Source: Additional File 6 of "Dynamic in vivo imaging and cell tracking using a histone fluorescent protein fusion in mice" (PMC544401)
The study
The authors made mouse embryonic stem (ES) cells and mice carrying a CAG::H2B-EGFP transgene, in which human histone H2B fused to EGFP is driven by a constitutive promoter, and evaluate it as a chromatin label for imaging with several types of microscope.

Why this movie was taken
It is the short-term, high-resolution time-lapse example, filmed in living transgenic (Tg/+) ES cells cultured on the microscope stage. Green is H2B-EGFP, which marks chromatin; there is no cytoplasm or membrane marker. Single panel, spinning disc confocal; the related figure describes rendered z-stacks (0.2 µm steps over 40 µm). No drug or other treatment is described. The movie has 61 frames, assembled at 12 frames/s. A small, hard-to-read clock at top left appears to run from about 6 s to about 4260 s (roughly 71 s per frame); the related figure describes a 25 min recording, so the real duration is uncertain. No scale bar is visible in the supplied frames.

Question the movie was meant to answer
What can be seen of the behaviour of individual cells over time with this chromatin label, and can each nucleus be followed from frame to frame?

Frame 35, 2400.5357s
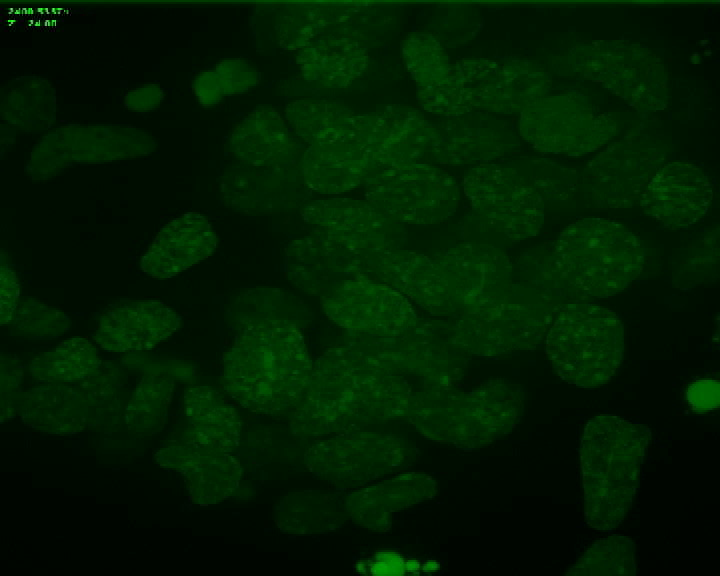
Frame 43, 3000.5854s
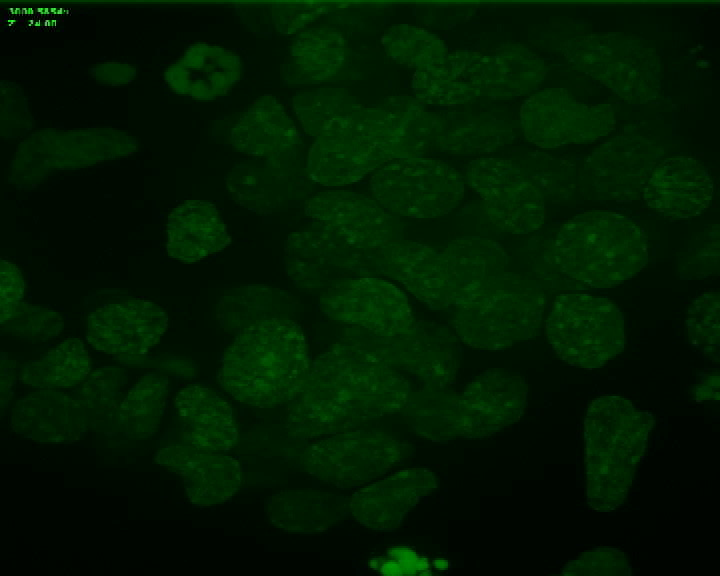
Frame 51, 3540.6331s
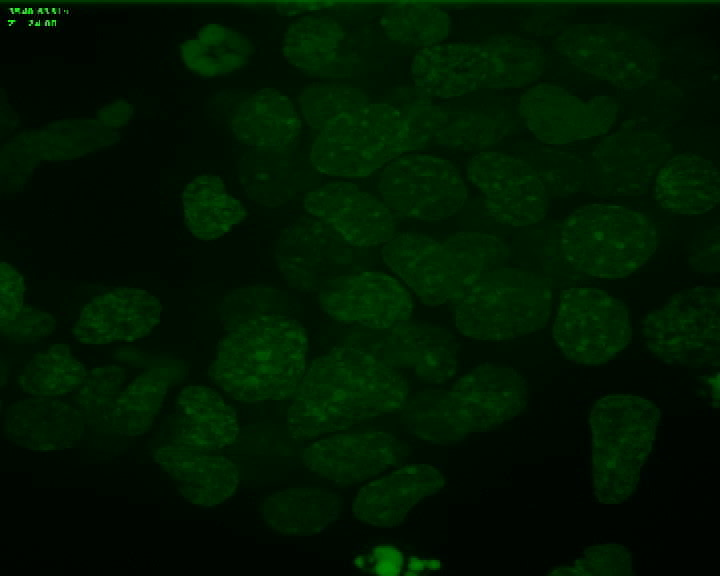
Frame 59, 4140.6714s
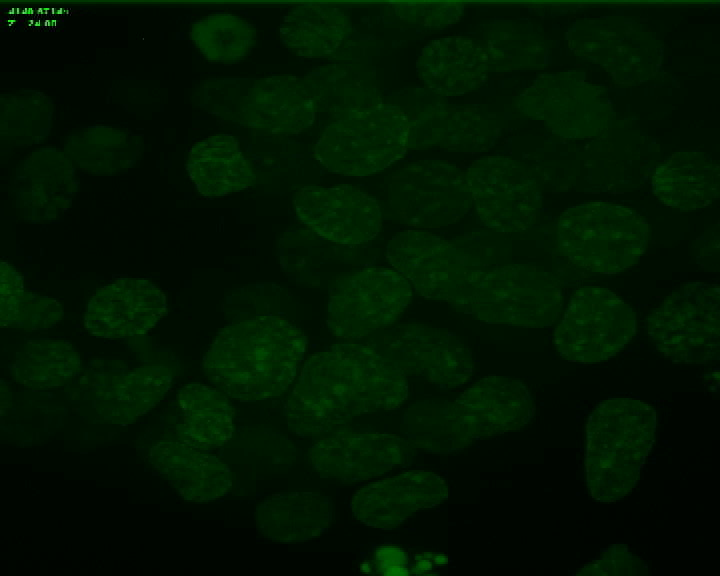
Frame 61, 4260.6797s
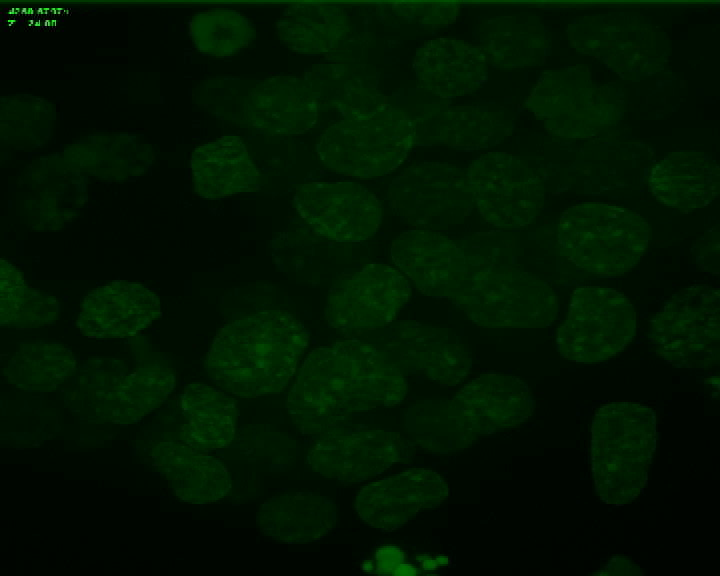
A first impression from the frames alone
The late smooth annulus could be one telophase sister seen down the spindle axis. Seen: the scalloped ring of frames 37-47 becomes a smaller, smooth-rimmed, closed annulus with a small round centre by frames 57-61. The notes read this as an undivided arrested ring. Established: sister chromatin sets in late anaphase or telophase often form a torus seen from the pole. Inference: if the spindle finally stood upright, anaphase could have put the second set out of this plane, and the smoothing and shrinkage would mark mitotic exit. The two explanations differ in total chromatin: a sister should hold about half. Against it, no partner is visible and the annulus has not clearly decondensed.

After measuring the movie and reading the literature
Late chromatin ring is probably still undivided
In one cell, a ring of condensed chromosomes becomes a little smaller and smoother late in the movie but stays dense and in focus, unlike the four daughter sets measured in the same movie, so it is more likely one undivided ring than one half of a finished division, although a division begun in roughly the last ten frames cannot be ruled out.

The decisive test, total chromatin through z and a search for a partner above or below, cannot be run: the overlay reads Z 24.00 in 61 of 61 frames. What follows concerns one cell.

This cell forms a chromosome ring by frame 5. The first reader proposed that its late, smooth form is one sister set seen down the spindle. The change in form is partly real. From frame 43 to 61 filled area falls from 2902 to 2177 px, outline roughness from 0.070 to 0.049 and the hole from 621 to 182 px. But the small, nearly closed form was there at frames 37-39, opened at 41-46 and closed again. Size and hole depend at least partly on tilt or section height; the ring is near edge-on at frames 22, 28 and 32-35. Only the smoother rim is new.

Sister sets should loosen. Four of four measured here do. The left pair, already apart at frame 1, falls from 78 to 47 and 74 to 54 in corrected brightness by frame 9; the top pair, dividing at frames 14-16, falls from 76 and 84 at frame 19 to 53 and 58 at frame 27. The ring's corrected mean is 40.2 at frame 43, 40.4 at 47 and 43.0 at 61. That speaks against an anaphase by frame 36 or at the step at 46-47.

It does not exclude one after about frame 50. The top pair stays dense for 5-7 frames after anaphase and also brightens and smooths. The ring brightens by about 15% between frames 47 and 58 and smooths from about 53-56, which counts against my reading. Geometry counts for it: each top sister moved about 40-51 px, against a ring 60-75 px long. Such a move along z should leave a fixed plane, yet edge sharpness holds to about frame 58-60. No second body is seen beside the ring. The in-plane sum does not halve, which is weak evidence.

The most likely explanation is one undivided figure, slowly compacting, at about 72%; a telophase sister gets about 12% and tilt alone about 13%. Stalling, its cause and any cell death are untested. The nearest opened paper reports light-prolonged mitosis in H2B-labelled cells; only a single mouse ES example is added.

The source paper arrows this cell in Fig. 6a as entering or completing mitosis, but stops at 25 min, before the annulus. Fig. 1d-f shows an ordinary mitotic ring in another ES cell. Other time-lapse movies do not resolve such rings. Low interest.

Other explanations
1. One telophase sister down the spindle axis (reader's idea; about 12%). FOR: annulus, smoother rim, slight brightening, unseen z; real sisters smooth and compact first. AGAINST: anaphase by f36 is contradicted by 25 frames without loosening, and by f47 by 14 frames, since 4 of 4 sister sets are clearly dimmer about 12-13 frames after anaphase (top pair down about 31% from peak by f27) or by f9 (left pair). NOT EXCLUDED on timing: anaphase after about f50, which would fit the smoothing from about f53-56. Against this too: the ring stays in plane and sharp, with no jump in form.
2. Tilt, section height or focus only (about 13%). FOR: size and hole reversible, right side dimmer from f47. AGAINST: smoother than at the same size before; sharpness kept to about f60. The f46-47 step may be a dropped time point (raised frame difference; clock supplied and a check suggest 3120 to 3300 s over f45-f47).
3. Bleaching, scaling or saturation (under 1%): corrected density is flat or higher, cell-region maximum mostly 61-116 of 255.
4. Apoptotic ring from the start (about 2%): chromosome arms at f5-17 speak against it. Late mitotic death is untested and falls within the best explanation.

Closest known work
Nearest: PMC10620154 (opened, passages). Same: prolonged mitosis under blue light in live cells with fluorescent H2B. Different: RPE1 and BJ human cells, controlled light doses and many cells; no smooth annulus in passages read. Left as new: only one mouse ES example of a ring that stays dense and becomes smoother, cause unknown.
PMC5832872 (opened, passages): prometaphase rosette and equatorial chromosome ring. Same: ring before anaphase. Different: transient, part of normal alignment.
PMC4807926 (opened, passages): H2B-GFP chromatin clumping in apoptosis of HeLa. Different: starts from interphase with a drug.
PMC544401: source.
Not opened, leads only: PMC12832742, PMC7408173, PMC3480639.

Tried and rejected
Bleach reference from the whole-colony median mixes in out-of-focus light; replaced by five tracked nuclei after a run that failed on a library argument. Segmentation at f1-2 merges with neighbours, and f10-12 and f16 give open rings; not used for conclusions. In-plane sum as a half-DNA test: rejected, one section cannot measure it. My earlier claim that sisters loosen within 6-9 frames was too strong: it counts from an already separated pair; from anaphase onset the top pair needs about 8-13 frames, so the window left open for late anaphase is wider. The disc statistic in a check uses radius 16 px for sister patches and 30 px for the ring, so only trends within each are compared. Absolute size not attempted, because figure and movie differ in aspect by eye. Figure-to-frame matching was by eye.

